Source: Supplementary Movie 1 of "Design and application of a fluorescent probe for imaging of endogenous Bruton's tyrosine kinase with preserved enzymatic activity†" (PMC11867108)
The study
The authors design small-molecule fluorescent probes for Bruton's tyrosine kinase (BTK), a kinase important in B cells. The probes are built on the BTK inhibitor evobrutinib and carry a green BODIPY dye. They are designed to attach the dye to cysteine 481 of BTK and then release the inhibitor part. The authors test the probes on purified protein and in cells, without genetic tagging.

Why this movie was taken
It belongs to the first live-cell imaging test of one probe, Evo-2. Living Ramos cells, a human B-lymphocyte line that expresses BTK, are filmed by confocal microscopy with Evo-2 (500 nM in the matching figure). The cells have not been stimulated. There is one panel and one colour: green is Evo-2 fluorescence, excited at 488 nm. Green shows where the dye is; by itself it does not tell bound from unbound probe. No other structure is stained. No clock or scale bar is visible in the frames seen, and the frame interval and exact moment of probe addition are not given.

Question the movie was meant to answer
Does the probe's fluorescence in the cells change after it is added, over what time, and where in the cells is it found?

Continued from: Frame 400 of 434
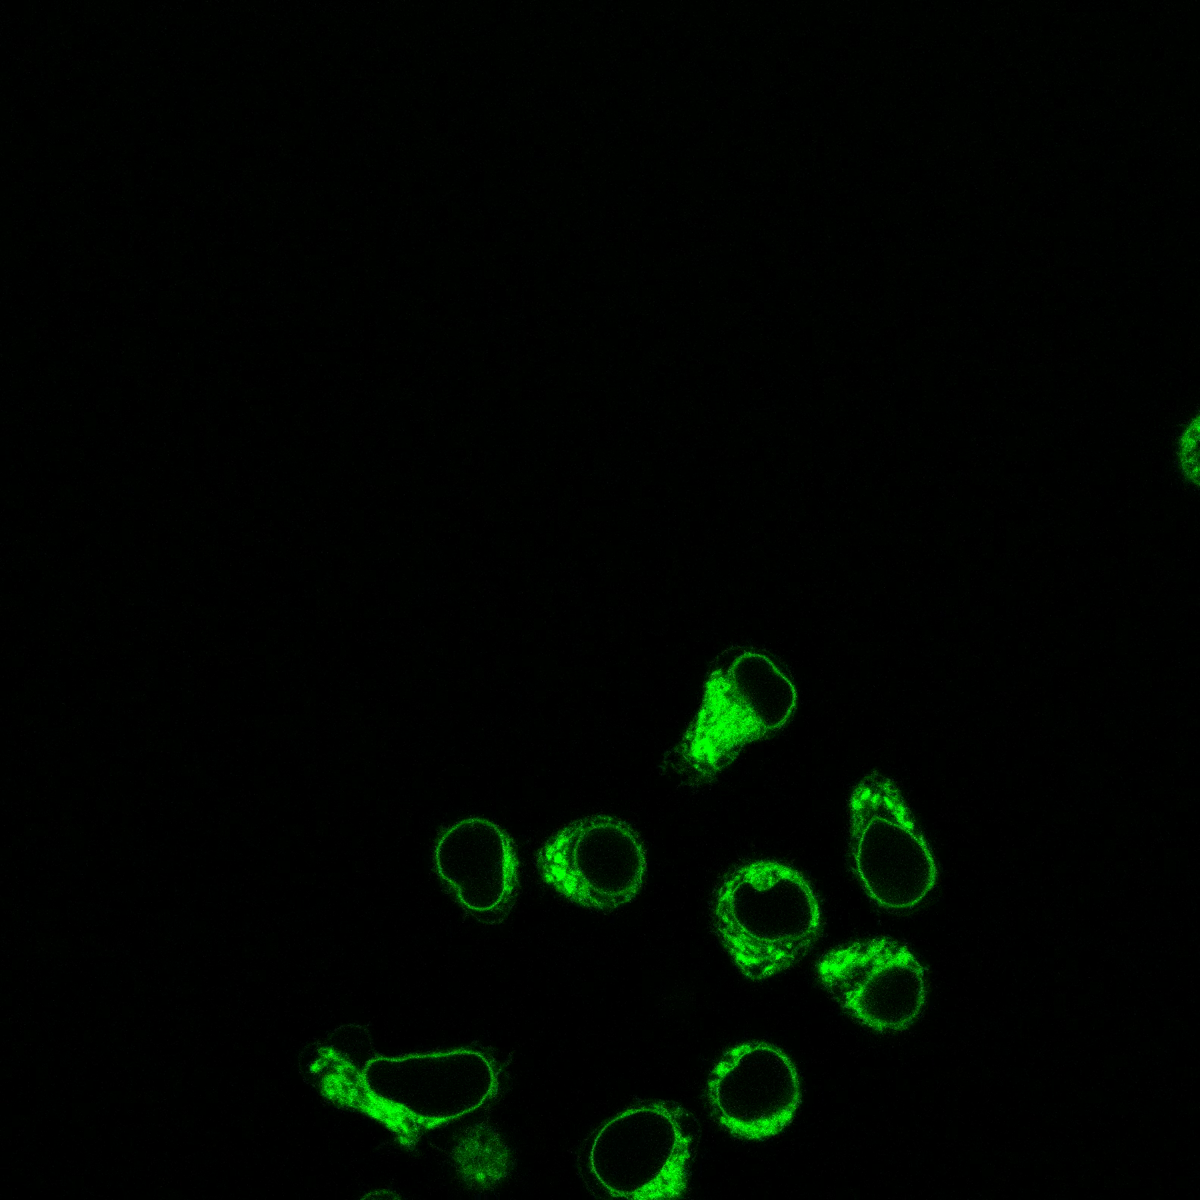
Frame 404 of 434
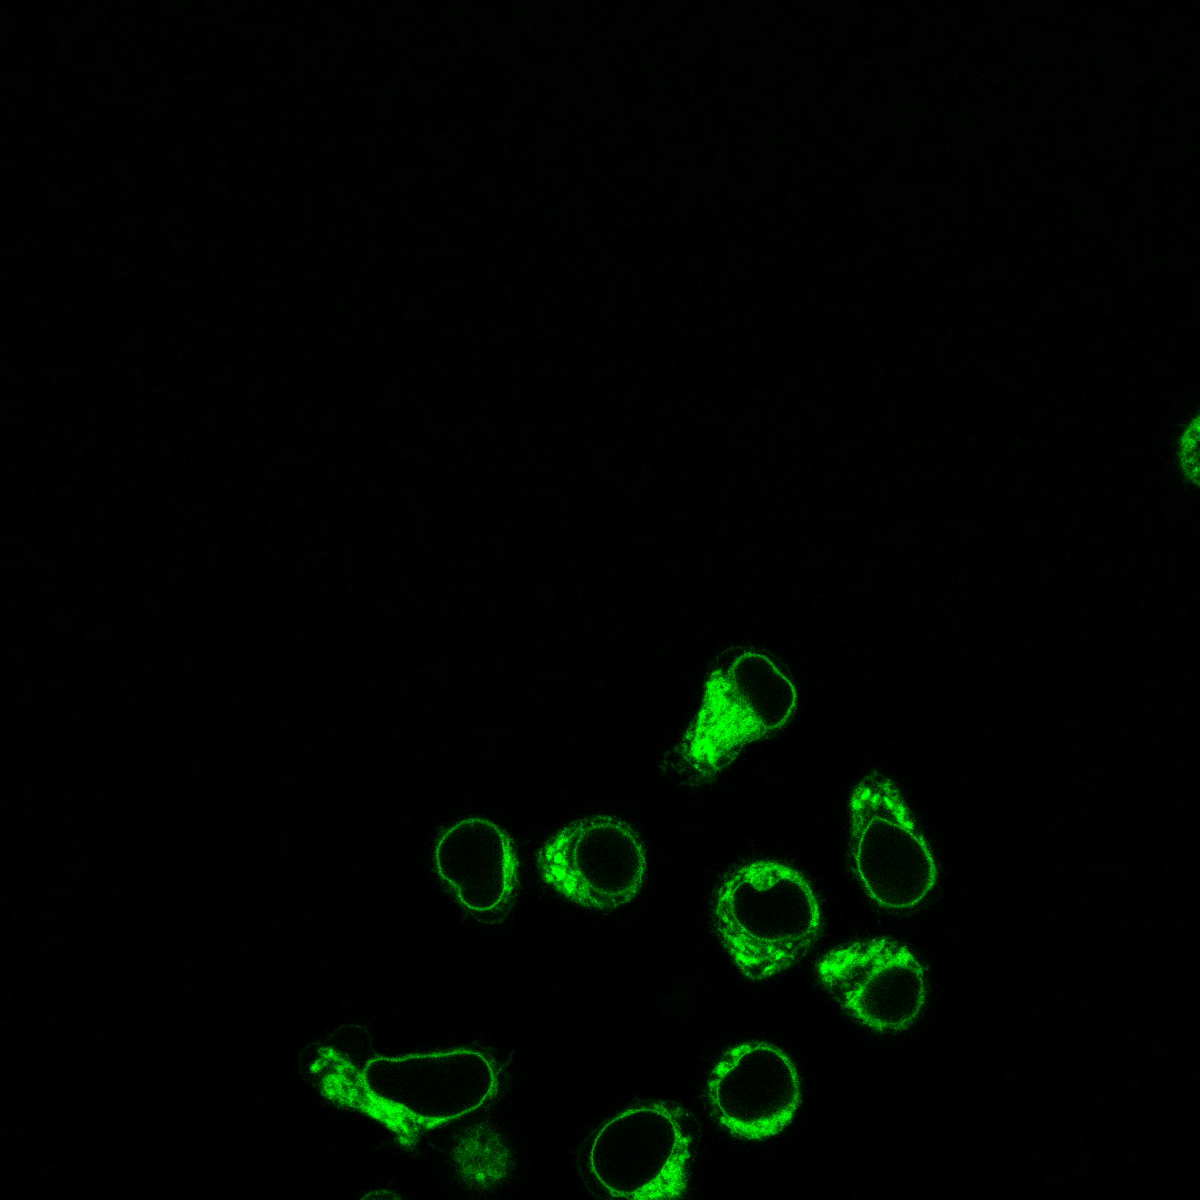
The Ramos cells show no change because these four frames repeat one acquired image: the cells and organelles are identical apart from faint recompression. The interval therefore holds no biological time, and says nothing about whether loading is steady or whether organelles, the tip bodies or the dim bulge have paused.

The cell with the indented nucleus does show where dye is held when cytoplasm is scarce: its nuclear rim is a sharp, continuous line, while the thin cytoplasm outside gives only a faint, ragged fringe. A soluble labelled kinase would not be expected to form such a line, so dye in the nuclear envelope and adjoining ER is the likelier source there. This does not exclude a weaker BTK-bound pool, which a competition or washout test would be needed to reveal.

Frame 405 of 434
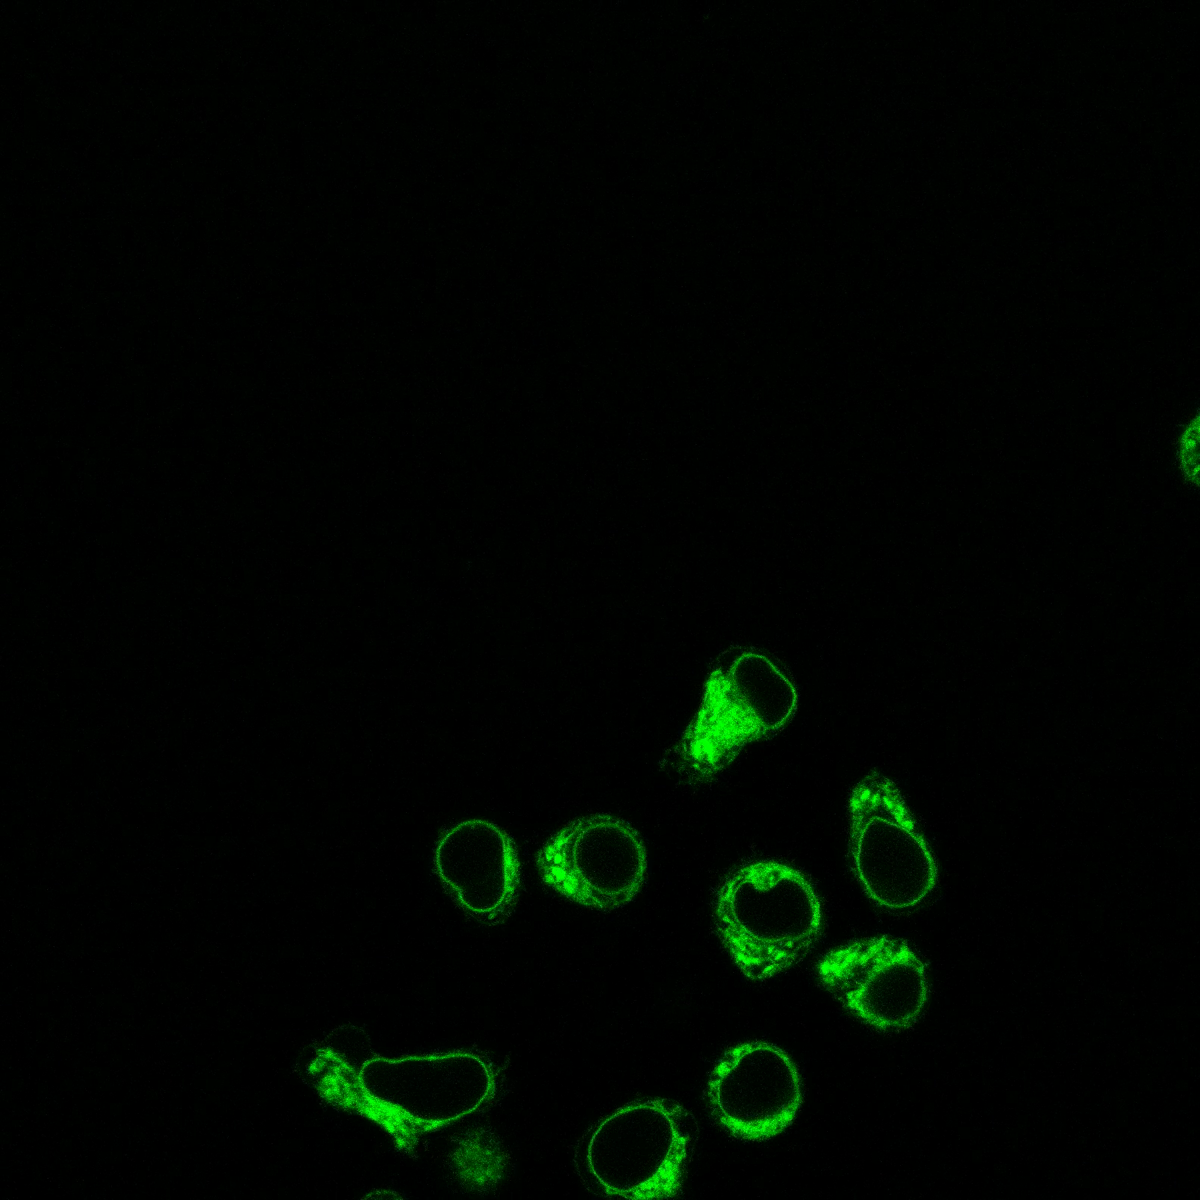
The Ramos cells stay near steady Evo-2 loading, with no overall gain and dark nuclei, but their organelles rearrange slightly in this one new acquired image. In the cell with the indented nucleus, a small elongated body appears in the thin cytoplasm beside the nucleus, inside a pocket bounded by a faint outer membrane where there was only a faint fringe. It is probably a mitochondrion or vesicle that moved into the pocket or the optical section, already carrying dye, since local filling would hardly be so abrupt. The round cell's bright bodies hold their places.

The elongated cell's nucleus shifts slightly toward its organelle-filled end, continuing its earlier direction, while the dim bulge persists.

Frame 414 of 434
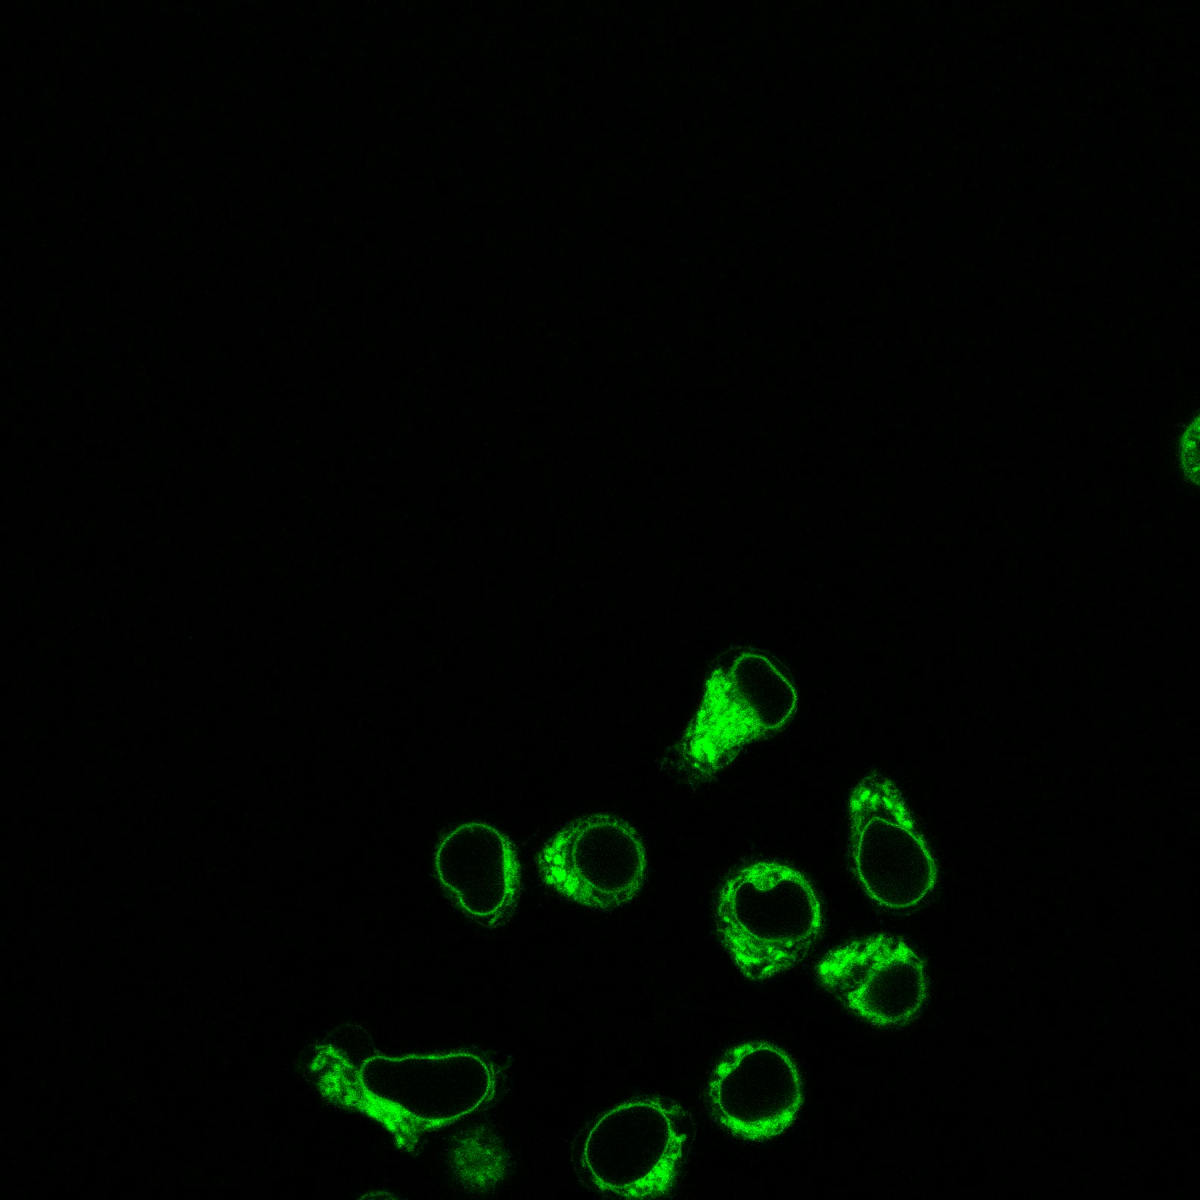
The Ramos cells remain near steady Evo-2 loading: cytoplasmic signal does not change beyond flicker, and the nuclei stay dark inside sharp rims. The small changes are mechanical. The cell cut off by the field's lower edge moves slightly farther into view, carrying its nucleus and organelle-rich cytoplasm together, which suggests slow displacement of the whole cell. In the elongated cell, the organelles at the tip look looser and more strand-like, probably as mitochondria or other labelled membranes shift within or through the optical section.

The dim bulge beside that end keeps its faint membrane and still admits no visible organelles. Blebs in other cells usually retract within a minute or two, but without a frame interval its lifetime cannot be judged. The body beside the indented nucleus remains as a thin element, supporting a real organelle there.

Only one new image falls in this interval, since each is shown for five frames, so the stretches without change say nothing about cell dynamics.

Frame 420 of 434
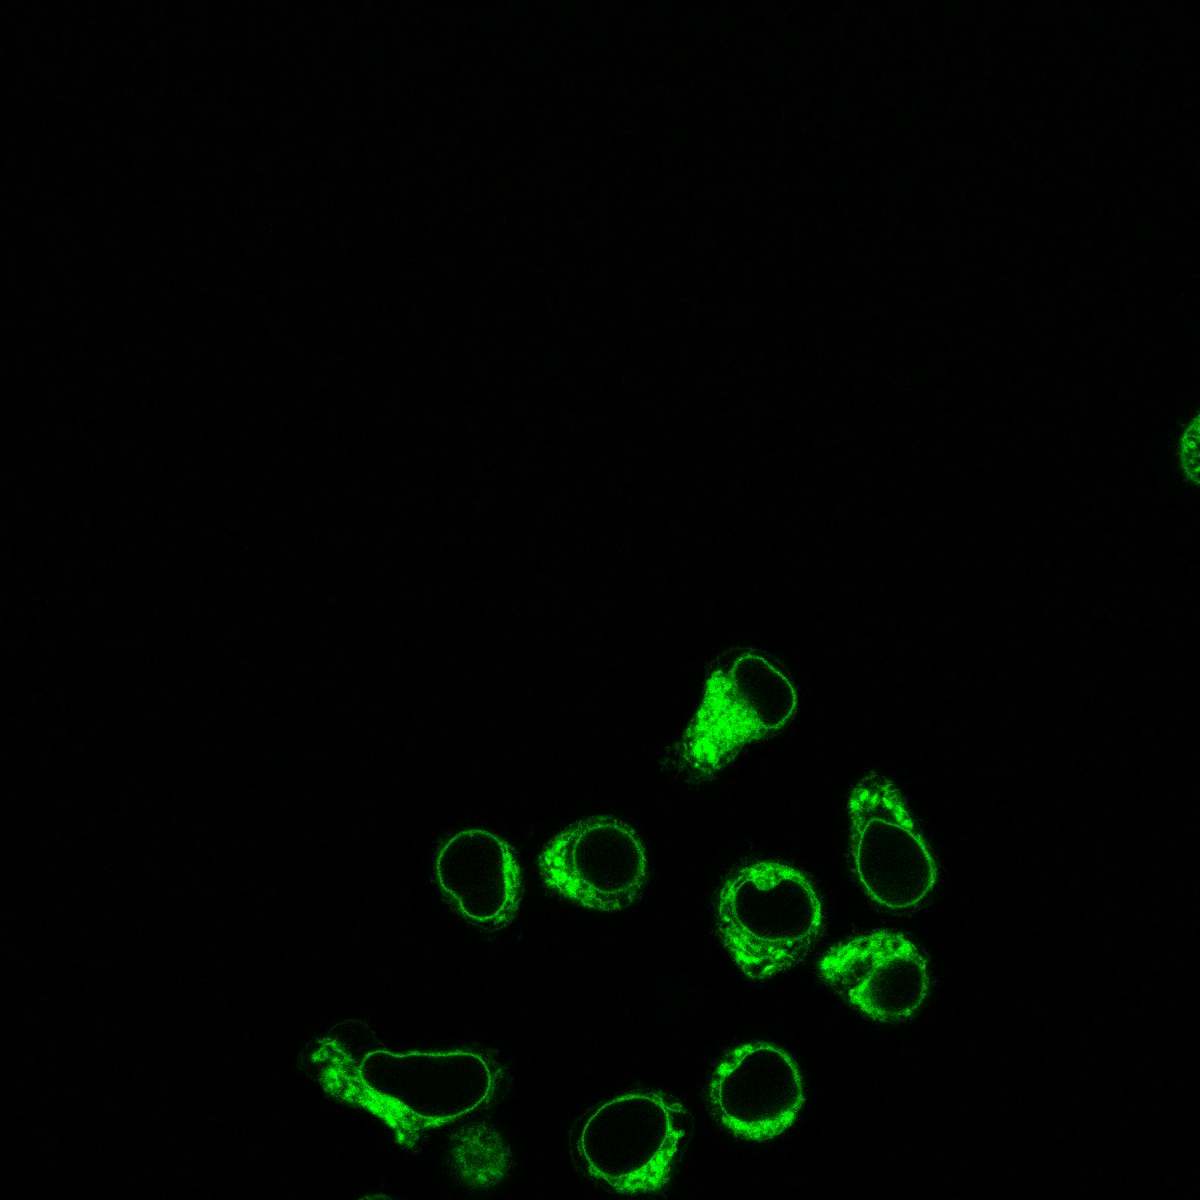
The Ramos cells stay near steady Evo-2 loading, with unchanged cytoplasmic brightness and dark nuclei, while slow movement continues. The cell with the indented nucleus shifts slightly toward the elongated cell, its nucleus carried along with the shallow notch little changed. The thin body beside this nucleus persists, moving and turning within its pocket of cytoplasm. An organelle that stays for several images is more likely a mitochondrion or similar body that moved in than one briefly crossing the section.

The cell at the field's lower edge keeps edging into view, and a small, dye-lined structure starts to stand out beside its nuclear rim. In the round cell, the bright bodies hold their places apart from small shifts.

The elongated cell's bulge persists with its faint membrane and dark interior, while the adjoining organelles clump slightly without entering it. Dye therefore remains mainly with organelles, though any weaker BTK-bound pool stays unresolved.

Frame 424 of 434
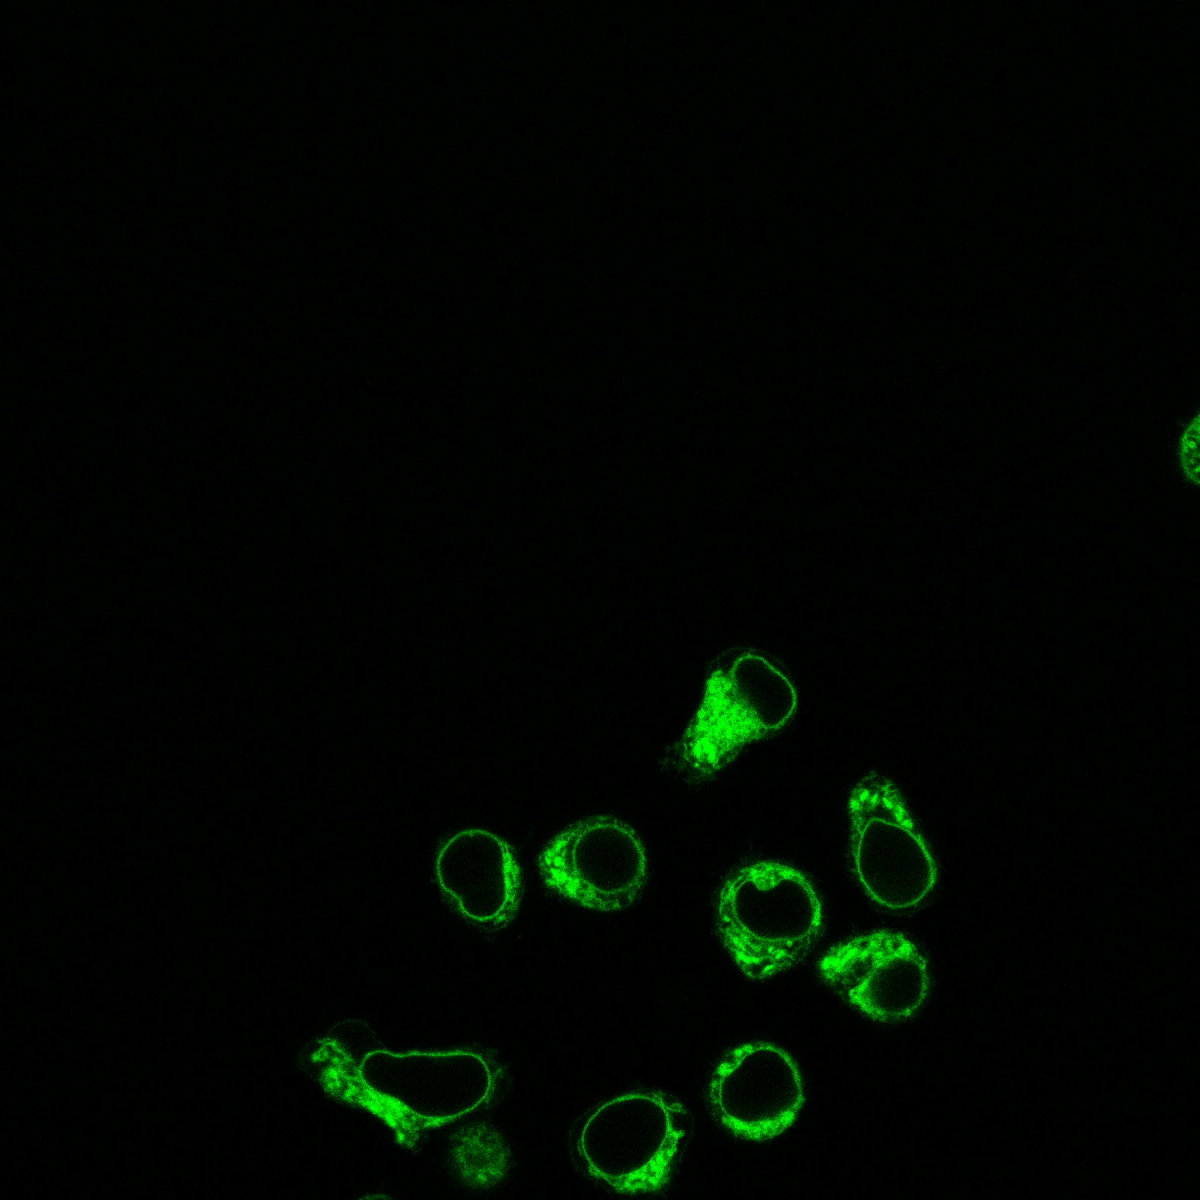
The Ramos cells show nothing new over these four frames, which repeat one acquired image, so the interval neither supports nor weakens the near-steady loading and does not show that cells or organelles have stopped moving.

The cell just below the tapered one keeps several dark holes in its organelle-rich cytoplasm, with dye in the material around them. A lipophilic BODIPY dye would be expected to enter lipid droplets, so fluid-filled vacuoles or endosomes are likelier. The faint haze over this cell's nucleus is probably out-of-focus cytoplasmic signal, since the neighbouring tapered cell's nucleus is darker inside an equally continuous rim. Neither feature separates BTK-bound dye from dye held in membranes.

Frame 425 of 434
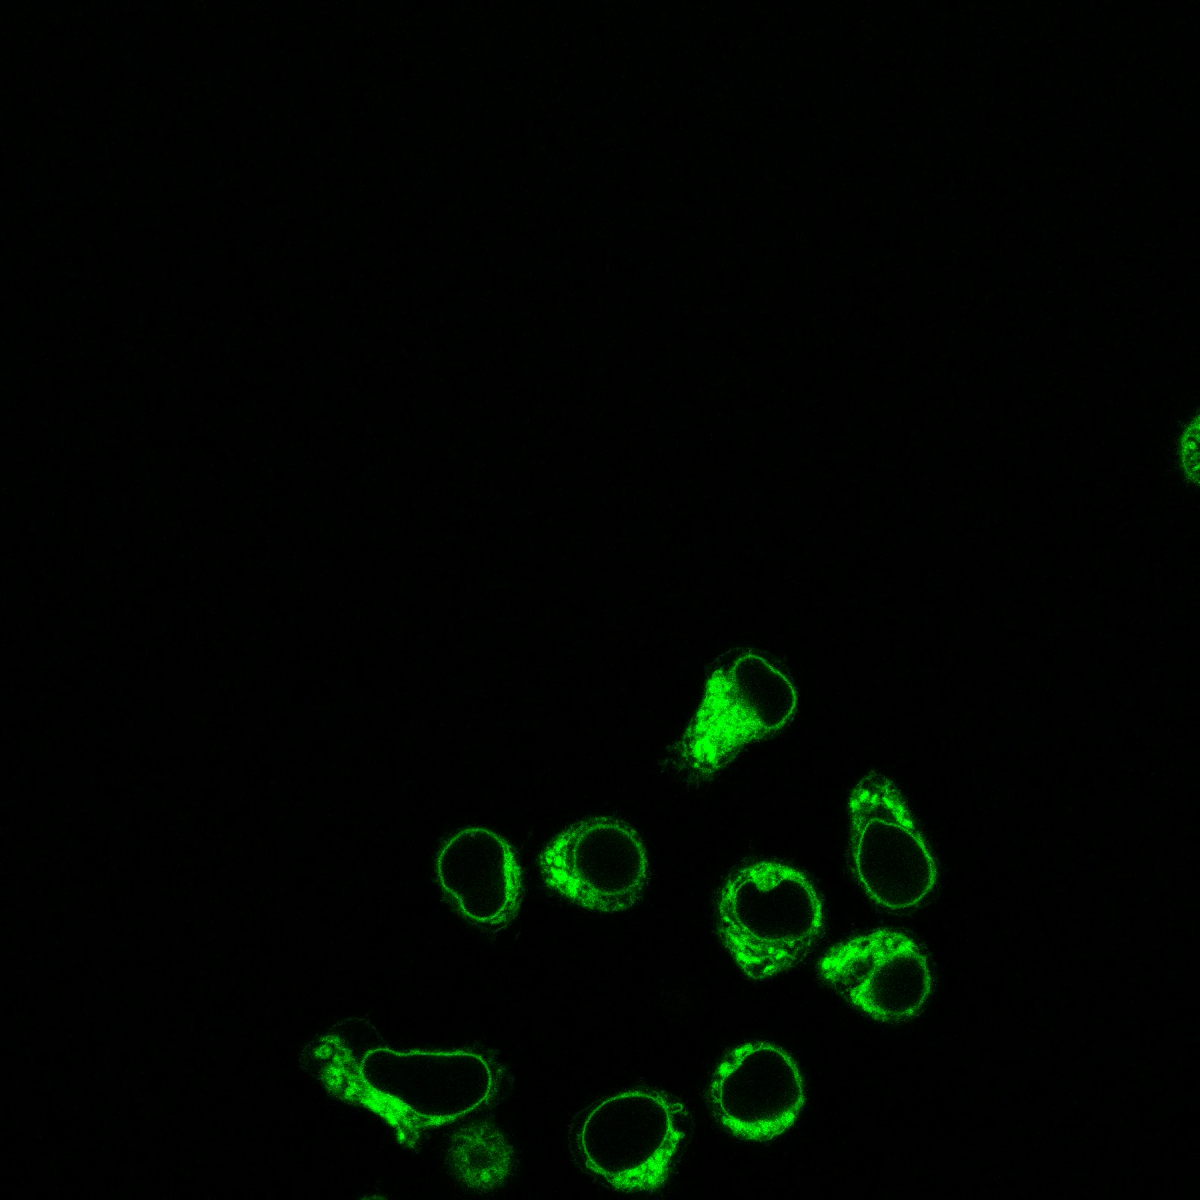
The Ramos cells stay near steady Evo-2 loading, with level cytoplasmic signal and dark nuclei, but their labelled organelles rearrange in this single step. At the tip of the elongated cell, the loose strands give way to rounder, ring-like bodies. In the cell at the lower edge with the large round nucleus, a small looped structure beside the nuclear rim becomes clearer. These could be vesicles with dye in their membranes, or curled mitochondria or ER tubules turning through the optical section; stressed mitochondria elsewhere can form such rings, but the dye cannot identify them. Outlines with dimmer centres again favour membrane-held dye, without excluding a weaker BTK-bound pool.

The small hazy cell regains a dim central void, probably its nucleus returning to the section, which supports the grazing explanation. The elongated cell's bulge still excludes organelles.

The change is the step to one new acquired image after repeats, so the organelles' true speed remains unknown.

